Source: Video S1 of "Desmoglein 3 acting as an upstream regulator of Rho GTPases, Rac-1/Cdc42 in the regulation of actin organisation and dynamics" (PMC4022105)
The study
The authors change the level of desmoglein 3 (Dsg3) in cultured human epithelial cells, by overexpression or RNAi knockdown, and examine the actin cytoskeleton, Rho-family GTPases, cell shape, cell edges and migration.

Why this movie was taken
It is the control of a pair. The cells are A431-V, a human vulval squamous carcinoma line carrying the empty vector, with only their own low level of Dsg3; the companion movie shows an A431 clone overexpressing human Dsg3. No drug treatment is mentioned. The cells were plated in an uncoated culture dish 3 h before imaging. It is a single transmitted-light view that looks like phase contrast, with bright halos around the cells; there is no fluorescent marker. 100 frames were taken, 1 min apart; the caption gives the duration as 1.5 h, although 100 frames at that interval would be about 99 min. Playback is sped up 120 times. No clock or scale bar is shown.

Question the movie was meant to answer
How do the shape, edges and position of these control cells behave over time after plating?

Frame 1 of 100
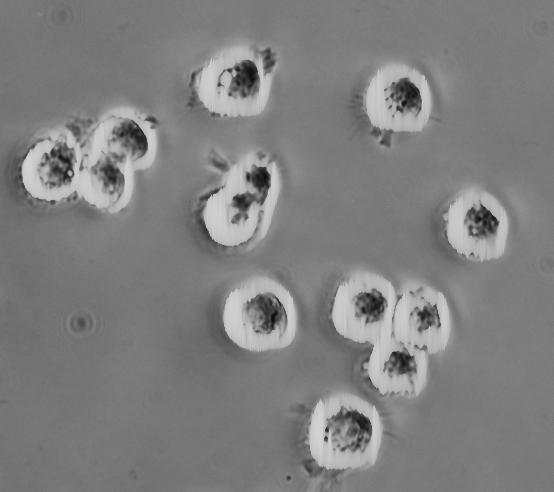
These A431-V carcinoma cells are at an early stage of settling on plastic: 3 h after plating most are probably attached, but they have hardly spread. Epithelial cells in suspension round up under cortical actomyosin tension. On uncoated plastic they probably grip serum proteins or their own secreted matrix through integrins, and Rac- and Cdc42-driven actin polymerization then pushes out lamellipodia and filopodia while Rho-dependent contraction opposes them. Where cells touch, cadherins, including desmosomal ones such as Dsg3, can join them. Carrying only empty vector and their own low Dsg3, these cells set the baseline for how edges, shape and position behave before Dsg3 is raised in the companion movie.

Most of the dozen or so cells are still tall and round, as their thick bright halos show; the halo also hides much of the true cell margin. Spreading has begun unevenly. Several cells extend small, dark, thin patches at one or two sites, and the lowest cell and the upper right one also bear fine spikes, either filopodia or retraction fibres. Others, such as the isolated central cell, show almost no protrusion; such a cell could be slow to settle or rounded for another reason, such as mitosis. Two trios already touch, though contact alone does not show that junctions have formed. One elongated body with two dark masses could be a close pair or a single misshapen cell.

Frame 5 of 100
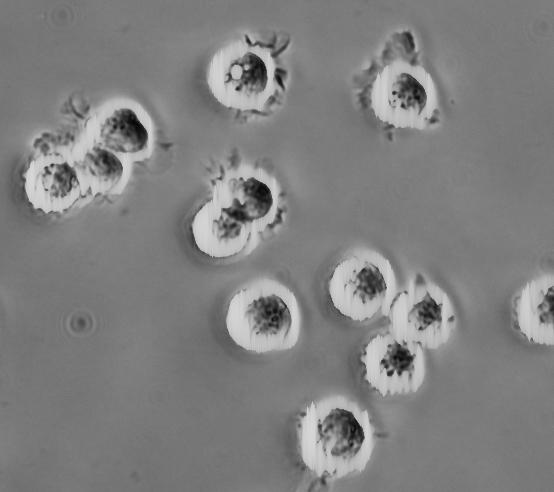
Within four minutes the cells' edges begin testing the plastic in different directions, with protrusions forming and withdrawing as actin polymerization probably outpaces contraction only locally. The upper right cell gains thin sheets on its upper and left sides while its lower tab shrinks. Its upper middle neighbour loses the left-hand patch and raises dark, curled folds opposite. These look like ruffles, lamellipodia that lift where adhesion is weak. The lone central cell remains round.

One cell is probably not firmly attached: the smooth, round cell at the right travels about one and a half diameters, mostly in the first two minutes, with no leading sheet. That suggests drifting or rolling rather than crawling. In the lower right trio, cells jostle and a gap opens, so those contacts are still loose. The elongated body now shows two rounded lobes, each with a dark mass, favouring a pair; whether they are recent daughters cannot be told.

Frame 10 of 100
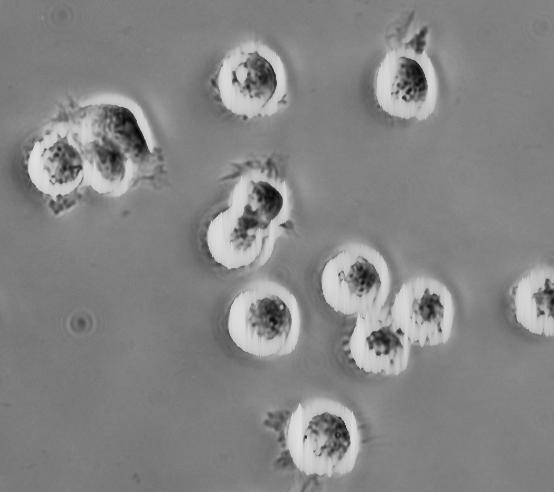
The cells are starting to bias their protrusions, keeping some and withdrawing others. The upper right cell drops its left-hand sheets but keeps and narrows the top one, while its body lengthens and shifts toward it. This fits traction through a few surviving adhesions, perhaps with Rho-driven contraction drawing the body forward. The lowest cell moves slightly left and raises a ruffled patch there, leaving thin fibres opposite. The upper middle cell loses most of its ruffles without spreading, so its protrusions have probably not anchored. The central cell stays round.

In the left trio, the upper cell flattens against its middle neighbour: its body broadens and the halo between them fades, while new ruffles reach out from their right side. That favours closer contact, though phase contrast cannot show whether cadherin junctions have formed. In the lower right trio, the lower cell moves up and left against the upper left cell, so those partners are still rearranging.

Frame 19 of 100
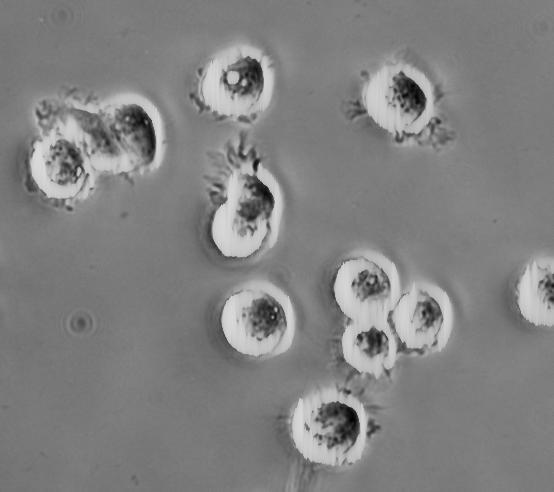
The cells are still not holding a direction: each new protrusion lasts a few minutes, then another edge takes over. The upper right cell shows this best. It loses the top sheet, raises sheets on both flanks, then ruffles at its lower right as its body shifts back that way, so the bias I described earlier was temporary. The upper middle cell's ruffles likewise appear on one side and then another. Probably actin assembly restarts wherever it is locally favoured, while adhesions are too few or short-lived to fix a front.

The lowest cell swaps its left ruffle for right-hand ones and moves upward; fibres lengthen behind it, suggesting retraction fibres still stuck to the plastic. The elongated body folds its upper ruffle back, then rebuilds it as a fan of finger-like folds. Its dark masses blur together for a few minutes, but the lower lobe stays round and bright, with a thin dark edge running down its side from the upper lobe. This still favours a pair, with the ruffling upper cell probably leaning over a smooth, rounder one. In the left trio, the middle cell stretches beside its neighbour. The central cell stays round.

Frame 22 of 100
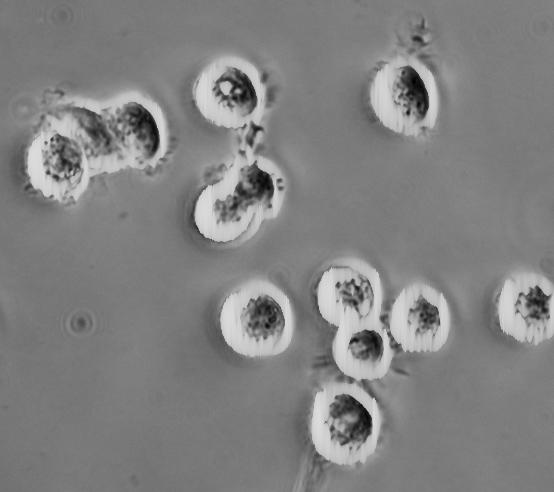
Neighbouring cells are now reaching each other through their protrusions. The upper middle cell and the elongated body both ruffle toward the space between them; by the third minute their dark folds meet in a narrow bridge, while the elongated body bends and its lower lobe swings left. This is a first touch that could let cadherins engage, but nothing yet shows a junction.

The lowest cell moves up and right until it abuts the lower cell of the right-hand trio, leaving fibres behind. That trio cell briefly fans protrusions left and downward, then largely withdraws them. It shifts left with its upper partner, so the right member separates, with only small dark processes left in the gap: the pair stays together while a looser contact gives way.

The upper right cell switches front again, shooting out a spike at the top within a minute. The spike broadens, then curls into a ruffle as the lower right one shrinks, probably another unanchored lamellipodium. The central cell remains round.

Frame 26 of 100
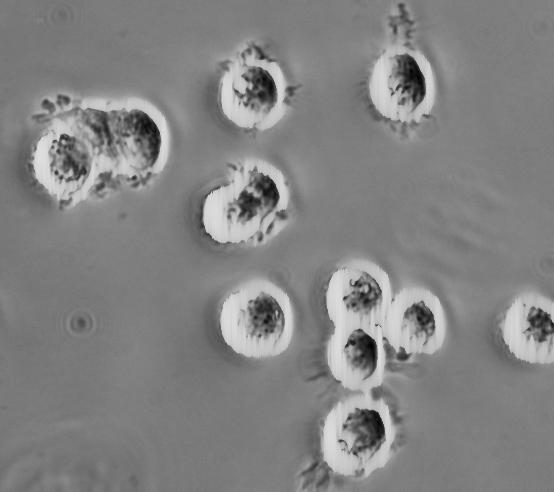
The first touch between the upper middle cell and the elongated body does not hold. The dark folds joining them thin and part within two to three minutes, and each cell then builds ruffles elsewhere: the upper middle cell on its right and then its top as it moves away, the elongated body along its lower right flank. Probably too few cadherin bonds engaged to resist retraction, although withdrawal of unanchored ruffles alone could explain the break.

The right-hand trio shows the opposite outcome. Its right member closes back against the pair within a minute and stays there, so the separation I noted was temporary. The lowest cell fans protrusions to its right, then edges right and slightly down, leaving a narrow link to its neighbour. Its trailing fibres give way to a shorter, ruffled patch, perhaps by retraction.

The left trio draws closer and ruffles along its lower side. The upper right cell still switches fronts, and the loose right-edge cell still drifts back and forth.

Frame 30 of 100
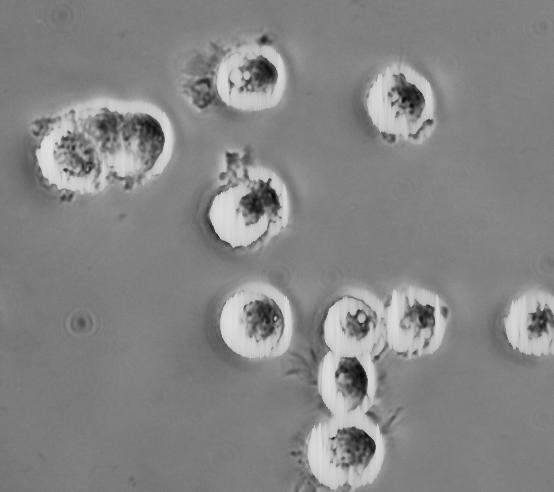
The right-hand group now behaves like a mechanically linked chain. The lowest cell moves down and left, and the two trio cells above follow by up to about half a diameter. The narrow link below them shortens until the bodies abut, while the right member hardly moves and ends up beside the upper trio cell. Their contacts probably carry tension, though each cell could also crawl or be squeezed along; which adhesion molecules hold them cannot be seen. The lowest cell moves toward the ruffled patch at its lower left, so that patch may supply traction or recoil rather than simply being a retracting tail.

The upper right cell withdraws its top protrusion within three minutes, leaving a fine fibre as its body shifts down and rounds. The upper middle cell shifts its ruffling from top to left, building a broad fan, and the elongated body swaps its flank ruffles for a top one. The left trio packs tighter, with fainter boundaries. The central cell stays round.

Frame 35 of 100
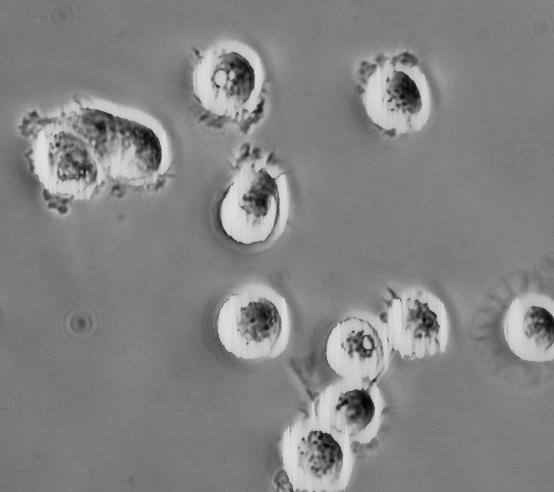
The cell at the right edge, which I had called loosely attached, now grips the plastic and starts to spread. Within about two to three minutes it extends a thin skirt with radial ribs around its visible margin. This even outgrowth is unlike the one-sided ruffles elsewhere: probably new integrin contacts let actin polymerization flatten a lamellipodium in many directions, the ribs perhaps being filopodial bundles or folds.

The elongated body changes form. Its ruffling upper lobe thins by the second to third minute into a dark crescent with its own halo along one side of the smooth, round lower lobe, then bulges up again. That fits one cell starting to wrap or climb over a rounder partner, though a single domed cell cannot be excluded.

The right-hand chain keeps moving as a linked group, the lowest cell going left and the next two following downward, while the right member stays nearly put but in contact. The cell above the lowest one draws its spiky left-hand tuft into a narrow, pointed strand as it moves away, which fits a tethered trailing edge. The upper middle cell moves into its left fan as that fan shrinks, then ruffles below, facing the elongated body, though the two do not clearly rejoin. The upper right cell switches its ruffles back to the top. The central cell stays round.

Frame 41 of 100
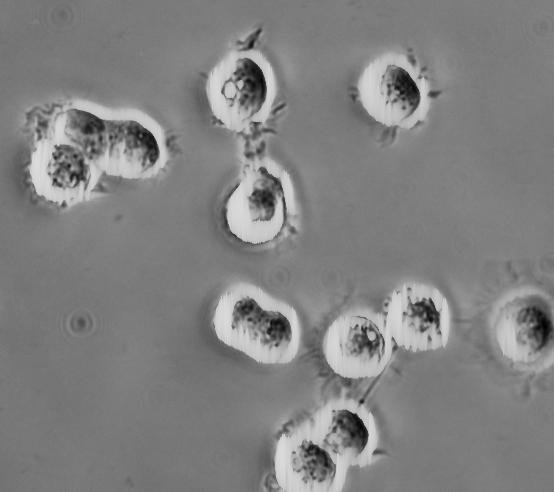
The central cell is dividing. Its round body lengthens from about the third minute and then pinches at the waist within two minutes, with its contents parting into two dark masses, as expected when spindle elongation is followed by an actomyosin ring, under RhoA control in other animal cells. The chromosomes cannot be resolved. Its long-held smooth, round shape was therefore probably mitotic rounding, not slow settling as I implied earlier.

The right-hand chain now gives way in its middle. The lower pair moves down, but a thin, straight strand still joins it to the upper two and lengthens, suggesting a stretched membrane tether under tension. The upper of the parted cells then puts out fine radial processes, so it too is starting to grip the plastic.

The upper middle cell and elongated body meet again through dark folds in the last two minutes. The right-edge cell's halo dims, suggesting that its body is flattening.

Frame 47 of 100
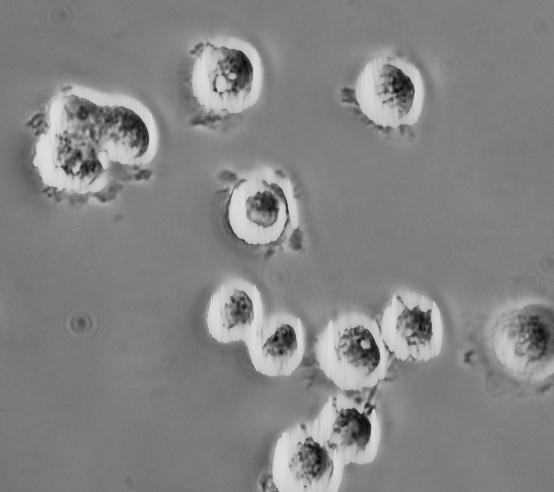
The dividing central cell is completing its furrow: over six minutes the waist narrows to a thin neck and two rounded daughters move apart without fully separating. Ring constriction probably leads to a midbody bridge here, but the halo hides it and abscission cannot be judged. Neither daughter shows clear protrusions yet, so cortical tension probably still dominates.

The right-edge cell is now the flattest single cell: its bright halo shrinks until about the fourth minute while the cell body widens and its granules show, as expected when a rounded cell lowers onto its adhesions. Its ribbed skirt fluctuates and then partly withdraws on the left, so this spreading already looks reversible.

The second touch between the upper middle cell and the elongated body also fails, within two to three minutes. The upper cell then fans ruffles leftward and moves that way, again favouring weak, short-lived contact. The elongated body keeps drawing its dark crescent around the round lobe as its upper bulge sinks. The left trio compacts, its internal boundaries fade further, and a fold arising in the notch between the lower and right cells joins ruffling along the underside, while the right-hand ruffle disappears. In the right-hand group, the strand shortens and thickens as the upper and lower pairs draw closer, with dark folds in the gap, though contraction and crawling cannot be distinguished.

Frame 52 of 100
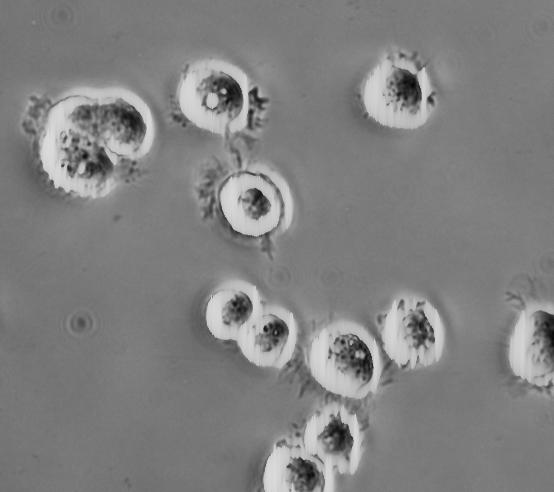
The cells' contacts are sorting into lasting and loose ones, while spreading remains reversible. The right-edge cell moves partly out of view and regains a thicker halo as its ribbed skirt withdraws, leaving a branched process above. It is probably rounding up again because contraction outpaced its young adhesions.

The elongated body has become a smooth, round cell inside a second rim: a thin dark line and an outer crescent now run over its top and right side, and ruffles grow from outside that line. No other round cell shows this double edge. One cell may have partly wrapped another, or lie over it, but phase contrast cannot show whether the inner one is enclosed. The upper middle cell moves down and touches it for a third time, again through a narrow strand.

The daughters draw closer instead of dispersing, with a clear boundary between them; a midbody bridge or new cadherin contact could hold them, but neither is visible. Fine processes now fill the gap between the lower daughter and the large cell of the right-hand group. That group loosens: its upper and lower pairs come close within two minutes, then part across thin fibres, and the right member begins to separate. The left trio rounds up as one compact cluster and loses most of its lower ruffles, consistent with stronger cohesion.

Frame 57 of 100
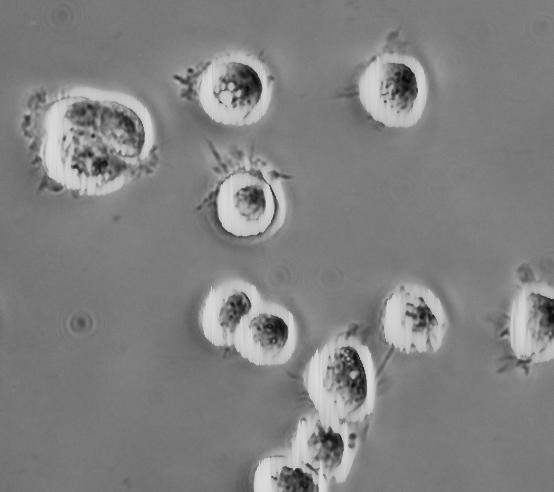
The upper middle cell passes its ruffling around its margin: over five minutes the active zone moves from right flank to top to left, suggesting a travelling zone of actin assembly rather than random restarts, at least here. As it goes, the third bridge to the elongated body breaks within about three minutes, and that body raises a fan of radial spikes on the facing side without reconnecting. More bright vacuoles become visible in the upper cell; they could be macropinosomes made by closing ruffles, or older vacuoles turned into view.

In the left trio, the notch between the lower and right cells nearly closes beneath a ruffle that swells, then shrinks, so their contact is still widening. The large cell of the right-hand group lengthens downward and rejoins the lower pair, making the loosening I noted partly temporary. Its right neighbour stays apart, tethered by a straight strand that suggests tension. The daughters remain paired, but the fine processes between them and the large cell largely withdraw.

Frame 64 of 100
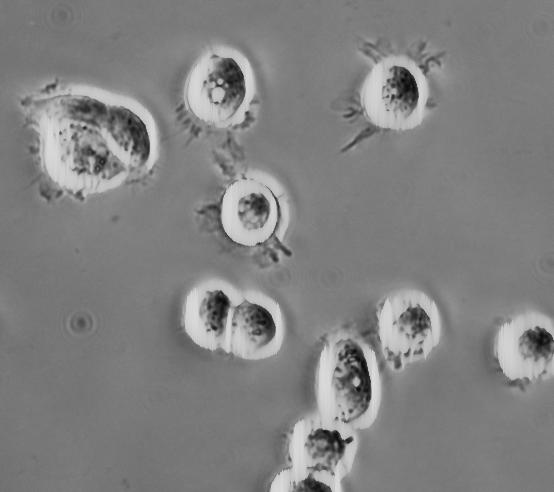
The daughter cells are widening their contact. Over the first four to five minutes the notch between them becomes a straight seam, which then persists as both cells flatten along it. Reduced mitotic cortical tension and new cell-cell adhesion could both contribute, but no junction or midbody can be identified. The pair still shows little protrusion and shifts away from the right-hand group.

In that group, the strand to the right member fades as the gap narrows, and ruffles from both sides fill it, so crawling or local adhesion may now be replacing the tether. The left trio's lower cleft reopens as a bright seam, so its near-closure was not the lasting widening I suggested. The right-edge cell ruffles at its lower side, then withdraws and rounds up in the last two minutes.

The upper right cell now protrudes at several sites at once, with fans at the top and a spike at the lower left, instead of favouring one front. The upper middle cell sweeps its ruffles to its underside, while the elongated body adds lower ones. A thin process from the elongated body spans the gap to those ruffles for about a minute, then the facing ends lie apart again. The upper cell's vacuoles seem fewer and larger, possibly by fusion or rotation.

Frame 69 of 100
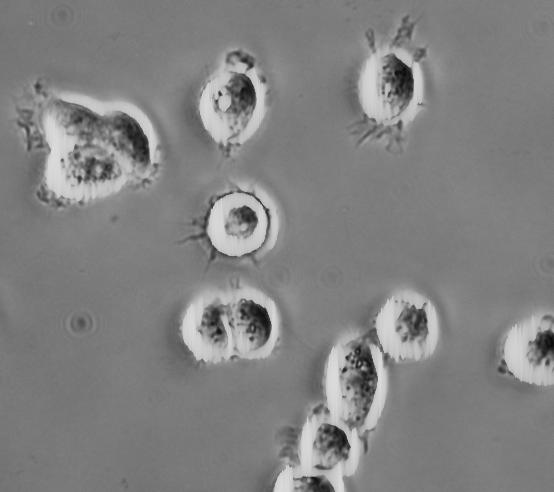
The upper middle cell and the elongated body touch briefly again: the process between them closes into a narrow strand for about two minutes, then parts by the third. The upper cell's stump shrinks as a new ruffle curls up at its opposite pole. The elongated body, now round, loses its broad ruffles and keeps fine radial spikes, either filopodia or retraction fibres left as lamellipodia withdraw.

The upper right cell withdraws its lower left spike, then extends its top protrusions and a lower fan while its body lengthens between them. Opposing traction probably stretches it without giving it a front.

In the left trio, the bright seam that reopened narrows and dims, so that opening was temporary too. Yet the outer notches deepen as ruffles spread on the left, so the cells may be pulling outward while staying attached. The daughters keep their seam and raise small processes above it, an early sign of renewed protrusion after division. The right member of the right-hand group loses its ruffles but stays against the large cell.

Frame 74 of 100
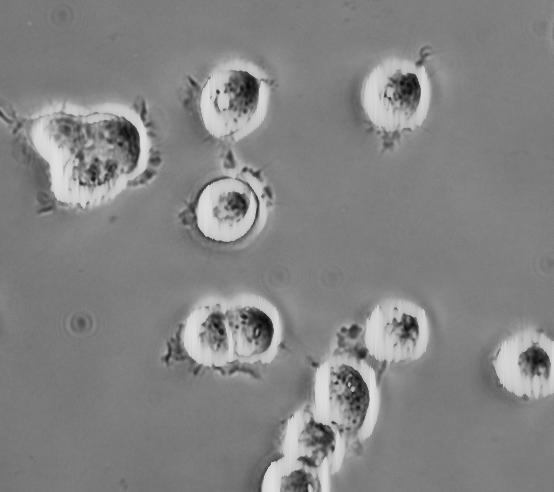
The daughter cells resume protruding in earnest, as the small processes in my last note hinted. From the second minute a spike, then a widening ruffle, grows at their lower left, and folds line their underside, while their shared seam persists. Cortical relaxation after mitosis probably lets actin-driven protrusion restart without breaking the contact.

In the right-hand group, the second-lowest cell throws out a broad leftward fan within a minute; it shrinks over the next two as the body shifts that way. The large cell shortens as it follows down and left, and the right member trails it. Ruffles and a thin strand span their gap, so they probably remain coupled.

The upper right cell loses most of its opposing protrusions and rounds up, fitting release of the stretch I proposed. The elongated body moves toward the upper middle cell, and facing folds nearly bridge them again. The left trio's upper notch becomes shallower while right-hand ruffles appear, so its outward pulling was also temporary.

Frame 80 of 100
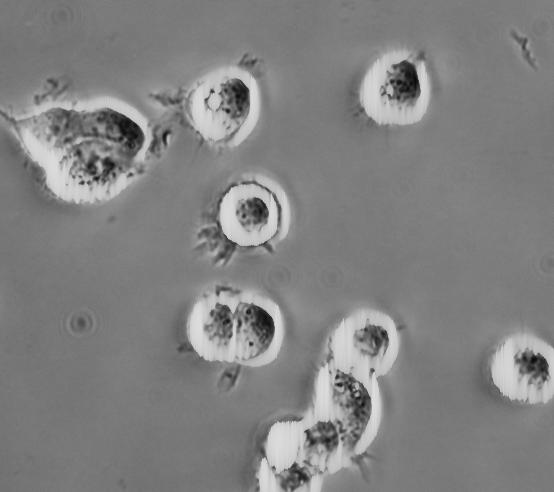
The right-hand group is tightening again: its right member moves down and left onto the large cell. The ruffles between them persist until about the fourth minute, then shrink as the halos merge, so these protrusions may have pulled the cells together before a broader contact replaced them. Crawling and adhesion cannot be separated here.

The left trio flattens into a triangular cluster. Its upper notch fills while the left cell stretches toward its outer process, and a curved boundary sharpens between the upper and lower cells. Outward traction probably reshapes the cluster without breaking its contacts.

The elongated body, still round, moves away from the upper middle cell, and their thin link is gone by the fourth minute. It then extends a faint, flat sheet at its lower left that within two minutes becomes dark, finger-like folds, the clearest sign so far of a lamellipodium lifting into ruffles, probably because few adhesions hold it down. The daughters keep their seam but lose most of their underside ruffles, so their renewed protrusion is also unstable.

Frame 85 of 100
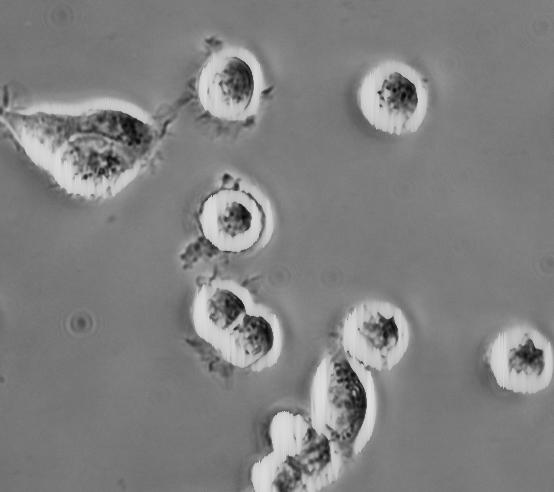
The daughter cells now turn as a unit: over five minutes their shared seam tilts from upright to diagonal as the left daughter rides upward and the right one sinks. Ruffles rise above the pair while the lower left process widens into a fan, so uneven traction probably turns them while the contact holds. A deeper notch beside the seam suggests each cell is also rounding slightly.

The right-hand group's tightening reverses. Its right member moves up and right, regaining its own halo and leaving only a narrow contact with the large cell, so the broader contact I proposed did not last. Next to the second-lowest cell, a bright, round bulge with almost no dark contents stands out and persists; it could be a large bleb, made when cortex and membrane part under pressure, or a tall part of the crowded cells seen through its halo.

The left trio stretches between opposite corners. In the last minute or two its right corner joins the upper middle cell through a thin strand, after an earlier approach failed; a junction cannot be inferred. That cell's large vacuole shrinks from view, by rotation, collapse or fusion with the surface. The elongated body advances toward its lower left ruffles, suggesting they now give some traction.

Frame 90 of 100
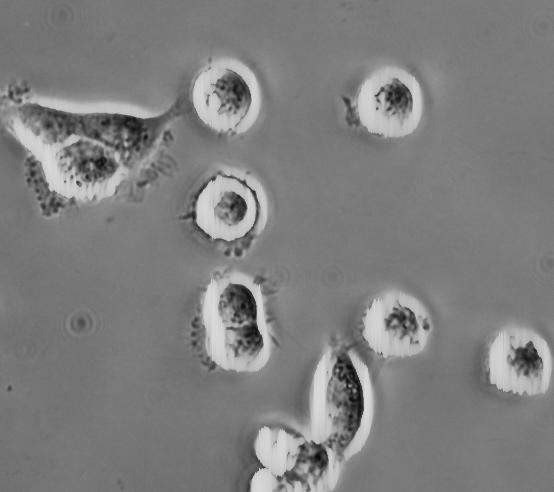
The left trio and the upper middle cell hold their contact longer than the earlier touches in this field between separate single cells: their thin strand lasts all five minutes and thickens into a smooth, tapered arm as the upper middle cell loses most of its ruffles. Its shape suggests tension, and local inhibition of protrusion by contact is possible, but no junction can be identified. The trio meanwhile builds a broad ruffled fan at its lower left from the second minute, then folds at its lower right.

The daughters keep turning the same way until their seam lies nearly horizontal and the notch beside it shallows. Their lower left fan breaks into a fringe along that flank while fine spikes appear opposite, so the contact survives changing traction.

The right-hand group's right member pulls free of the large cell by the third to fourth minute, leaving only faint processes. The bright bulge by the second-lowest cell remains, longer than a typical bleb cycle of about 2 min in other cells (PMC4091095). The elongated body withdraws its lower left ruffles within about two minutes and shifts upward, so the traction I suggested there did not last.

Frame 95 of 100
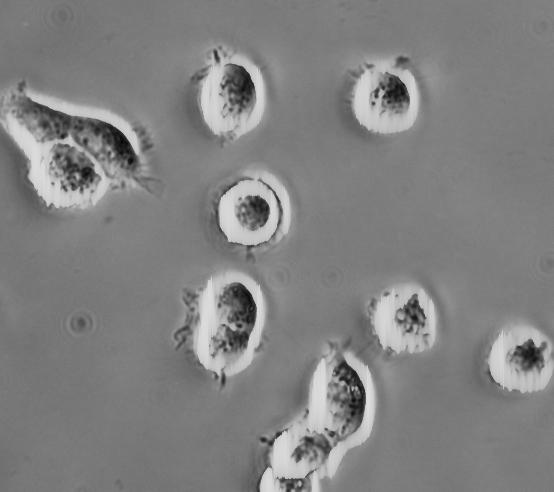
The left trio's arm to the upper middle cell lets go within the first minute, after about six minutes of contact. The arm shrinks to a pointed stump, and over the next two minutes the trio's right corner recoils into a smooth, curved edge. Release of tension fits this shape change, probably because few cadherin bonds had engaged, though weak grip on the plastic could also contribute. The trio stays together, withdraws its lower left fan and narrows its lower right ruffles into spikes.

The upper middle cell resumes ruffling at its top by the second minute, away from the lost contact, then briefly below as it lengthens. This is compatible with contact having restrained protrusion, but cannot prove it. The upper right cell moves its activity from left to top, while the elongated body loses most ruffles and shifts right.

The daughters remain joined as their left fringe grows into a fan and their seam becomes less regular. Faint fibres persist between the right member and the large cell.

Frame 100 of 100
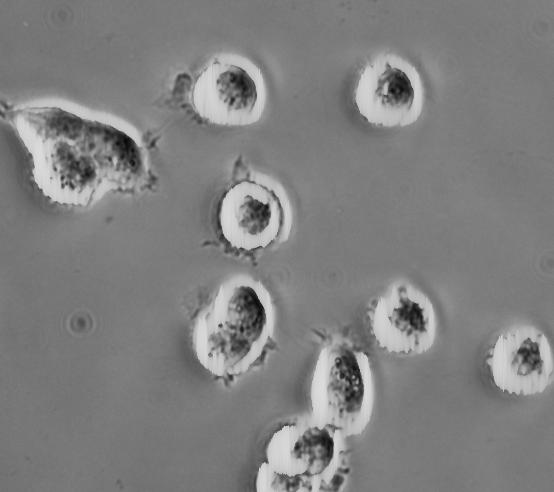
Most single cells end the movie as they began, repeatedly probing without settling into a spread shape. The elongated body sends a process down to the daughters, touching them within two minutes; it thins to a beaded strand, then parts by the last minute as a new spike rises at the opposite pole. The daughters stay together but shift their ruffling from left to lower right, and their seam becomes hard to trace, through closer contact or overlap.

The left trio draws its left end into a narrow, probably tensed strand, and its internal boundary fades. Facing it, the upper middle cell first rounds up, then raises a new leftward ruffle, while the upper right cell loses its protrusions. The right member briefly extends toward the large cell without a clear lasting reconnection.

Over about 99 minutes, these controls show active, short-lived ruffles and mostly transient contacts, probably because anchorage is weak. The upper middle and upper right cells end within a fifth of a diameter of where they began, while the large cell of the right-hand group moves down by more than one diameter and the cell below it by more again. Dsg3's role cannot be judged from this movie alone.

